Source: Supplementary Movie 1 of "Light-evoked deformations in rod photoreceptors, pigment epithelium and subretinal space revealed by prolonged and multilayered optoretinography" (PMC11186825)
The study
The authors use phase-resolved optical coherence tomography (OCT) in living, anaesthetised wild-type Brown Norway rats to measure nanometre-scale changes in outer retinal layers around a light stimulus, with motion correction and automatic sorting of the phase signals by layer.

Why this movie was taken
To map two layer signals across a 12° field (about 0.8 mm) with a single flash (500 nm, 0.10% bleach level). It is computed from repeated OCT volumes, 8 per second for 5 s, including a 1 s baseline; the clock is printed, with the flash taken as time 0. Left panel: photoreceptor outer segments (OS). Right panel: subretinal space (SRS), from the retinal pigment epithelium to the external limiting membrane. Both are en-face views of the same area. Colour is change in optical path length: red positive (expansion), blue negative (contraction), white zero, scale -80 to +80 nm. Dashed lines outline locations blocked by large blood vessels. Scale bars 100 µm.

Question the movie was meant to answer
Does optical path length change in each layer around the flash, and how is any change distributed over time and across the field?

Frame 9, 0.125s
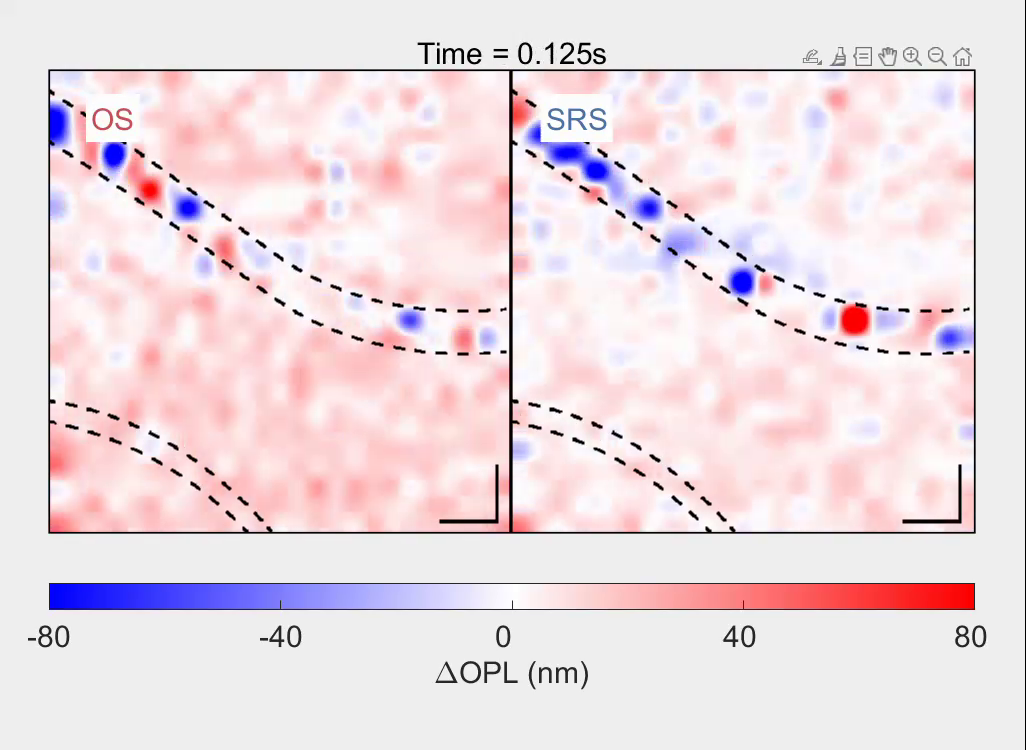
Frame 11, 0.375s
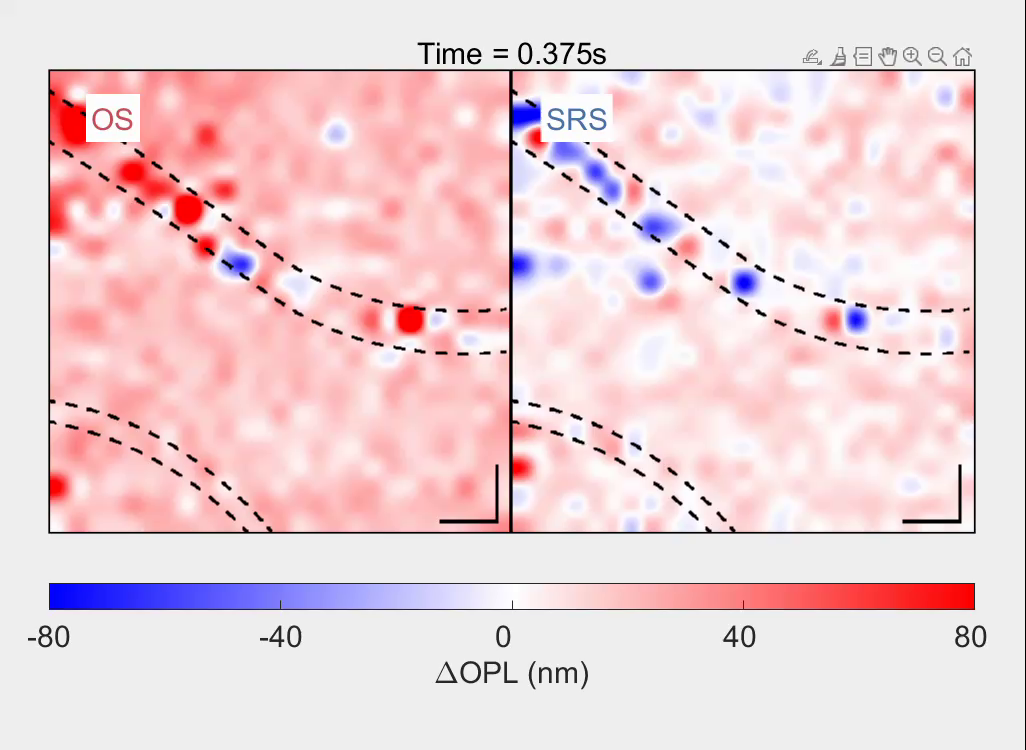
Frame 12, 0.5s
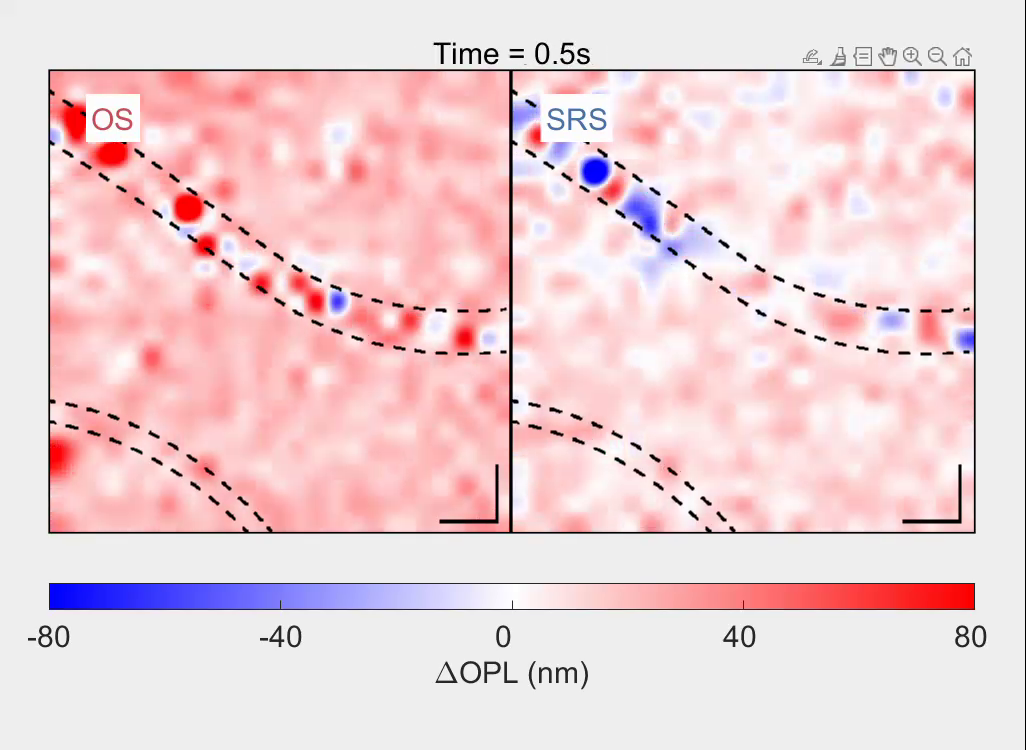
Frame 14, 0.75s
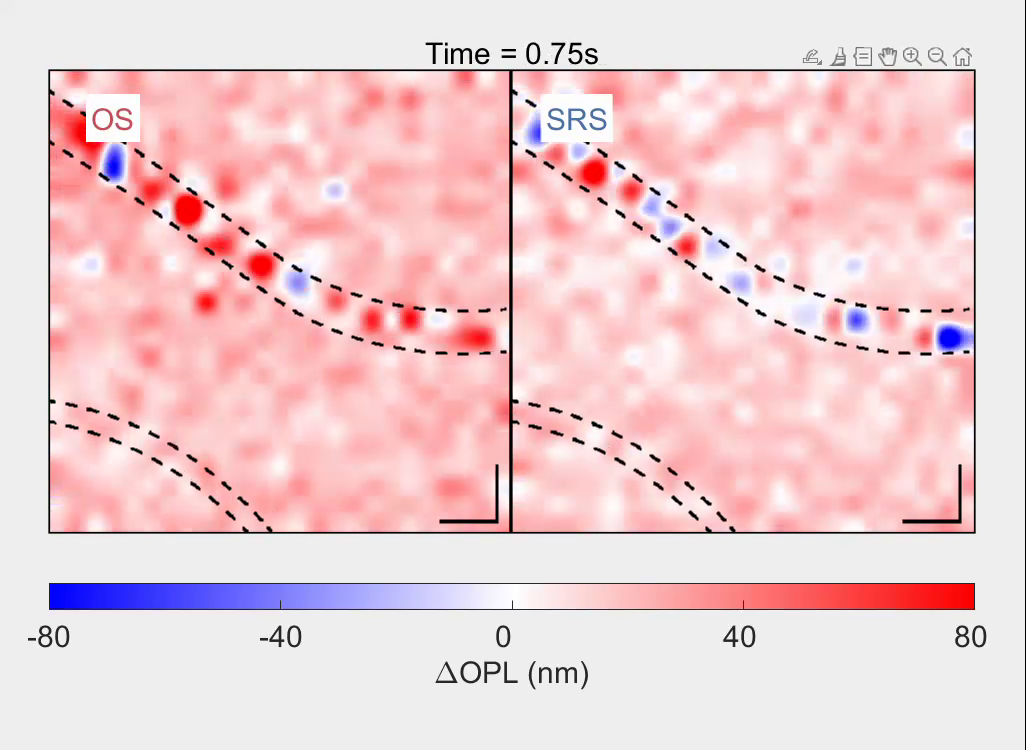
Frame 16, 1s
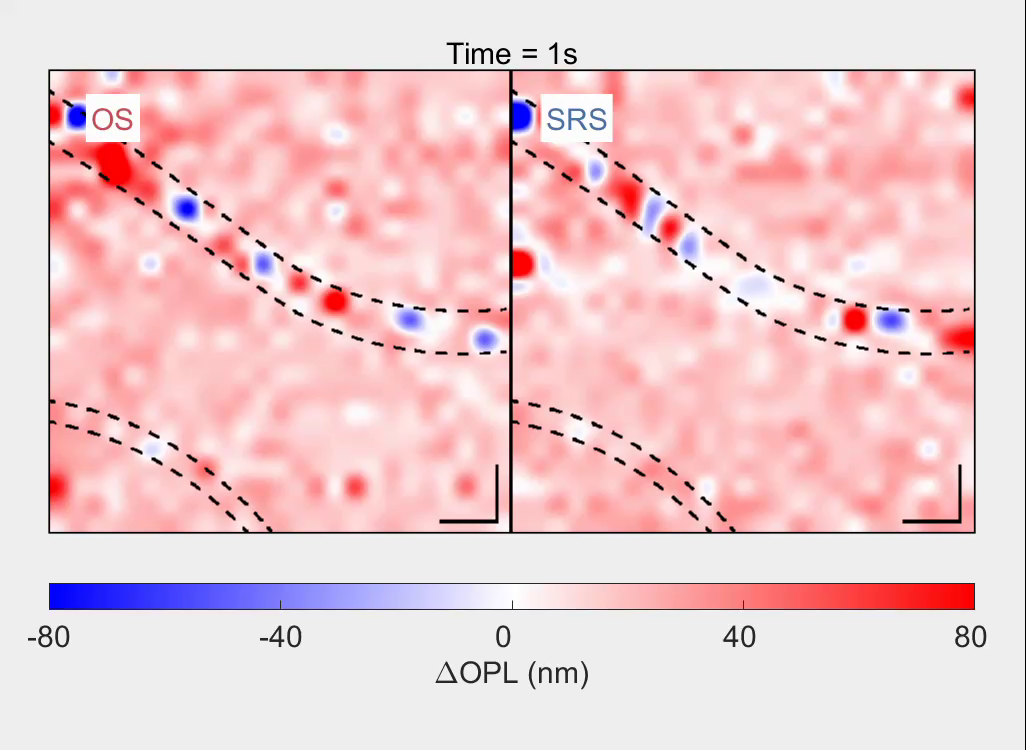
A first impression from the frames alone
The span that contains the outer segments first gains less path than they do, so some other sublayer must transiently lose path. Seen: the OS gains about 19 nm by 0.375 s while the SRS (pigment epithelium to external limiting membrane) gains about 7 nm. The gap closes only near 1 s. If the stated boundaries are right, about 11-12 nm is lost elsewhere in the span. Inference: the space at the outer segment tips may be compressed, or the inner segments may shrink as water moves into the outer segments. A shared-boundary or refractive index effect is the main alternative.

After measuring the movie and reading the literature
Rod tips swell while neighbouring parts thin
For about a second after a dim flash, the light-sensing ends of rat rods gain more optical length than the whole layer containing them, so something beside them must lose length; the source paper already plots the losses, and subtracting its curves puts the larger early share between the rod tips and the pigment layer, though this was not measured directly.

What could not be tested comes first. The movie shows two signals only, so it cannot say which neighbour of the outer segment thins. That answer rests on subtracting curves read by eye from the source figures.

A flash makes rat rod outer segments swell. The span from pigment epithelium to external limiting membrane should gain at least as much path unless something else in it loses path. In the movie it gains less: 18.8 nm against 7.2 nm at 0.375 s, a gap of 11.2 nm that is positive in 69 of 69 blocks of one eye and gone by 1 s. Before the flash the gap stays within 1.3 nm. Both maps drift upward equally, so the gap is safe but the early rise of the span is less certain. By the authors' definition the span contains the outer segment.

The same ordering is plotted in 3 of 3 source figures with single curves of both signals. The source states that the inner segment is compressed by about 10 nm and that presumed tips move about 35 nm toward Bruch's membrane. The reader's two candidate donors are thus already there.

Which matters more? The path to the tip signal grows more than the path to the epithelial signal in 3 of 3 plots, including the five-rat average at the movie's own flash strength, about 28 against 8 nm at 0.4 s. The tip zone carries the larger early share in the 2 of 2 recordings where the split can be read; the inner segment takes about a sixth to a third within the first second, then about half by 1.5 s in one of them.

Several results go against a stronger reading. The movie's gap is smaller than the five-rat difference. The pixel spreads of the two signal types overlap. Local swelling and local span change show no link. I had thought the inner segment yielded slowly; one recording agrees, but another implies a fast step of about 12 nm, so I dropped that timing claim.

The main doubt is that tips and epithelium are not resolved and traces are sorted partly by time shape, along a continuum. Bands chosen by depth alone show the same grading in one recording, which makes sorting an unlikely sole cause. Length and refractive index cannot be separated.

In four human subjects, with tips and epithelium directly segmented, the space beyond cone tips contracts while outer segments elongate. So the observation is real and the kind of effect is known. Only an explicit early budget in rat rods is left, and it is a subtraction of the source's own curves.

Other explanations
1) Inner-segment shrinkage as the main early donor: about 12%. For: reported in the text and plotted; in Fig 1c IS/OS steps up from BrM by about 12 nm almost at once while ELM stays near zero, so it can be fast. Against: a minority of the early deficit in 2 of 2 recordings.
2) Signal-sorting or mixing effect as the main cause: about 18%. For: the types are ends of a continuous arc sorted partly by time shape, with an intermediate class set aside; slow volumes were interpolated and smoothed before sorting. Against: depth-only bands in one recording show the same grading (about 45 nm top, 20 nm bottom), and blur between layers should shrink the gap (inference).
3) Refractive-index change instead of length: about 10%. OPL cannot separate them. An index change confined to the OS would appear in both signals and not make a gap; opposite changes outside the OS are needed (inference).
4) Drift or shared boundary: very unlikely; common drift cancels and the baseline gap is within 1.3 nm.
5) SRS does not contain the OS: contradicted by the authors' definition.

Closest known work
Nearest outside paper: PMC13274775 (opened; four human subjects): the tip-to-RPE space contracts while cone OS elongates, smaller in size, so IS/OS-RPE grows less than OS. Same kind of result; differs in human cones, within about 85 ms after the flash, with tip and RPE bands directly segmented. It mentions its group's earlier amplitude signs of such contraction at about 0.1 s in cones and 1.0 s in rods (not opened).
PMC11186825 (opened; source): same gap plotted, IS compression and tip motion stated.
PMC12775420 (opened, parts; rat, strong bleach): OS contracts, IS expands, ELM to RPE/BrM changes less than OS; partial compensation of opposite sign.
PMC11770343 (opened, passages; human light versus dark): OS shrinkage with SRS expansion, a different comparison.
Left as new: only the explicit early budget in rat rods at dim bleach, a subtraction of the source's own curves.

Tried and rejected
Saturation, drift or one bad region as the cause of the gap: rejected.
Local compensation test (SRS versus OS by block): r=0.15, uninformative; OS spread 2.7 nm against baseline noise 2.3 nm.
Gap versus late SRS: r=-0.11, no link.
My earlier argument that the inner segment is too slow to be the donor: withdrawn, because Fig 1c shows a fast IS/OS step; only its size argues against it.
Cannot be run here: direct tip-to-RPE measurement in the same volumes, and numerical closure from Source Data (only /data/main is in the sandbox). Figure values are by-eye readings.

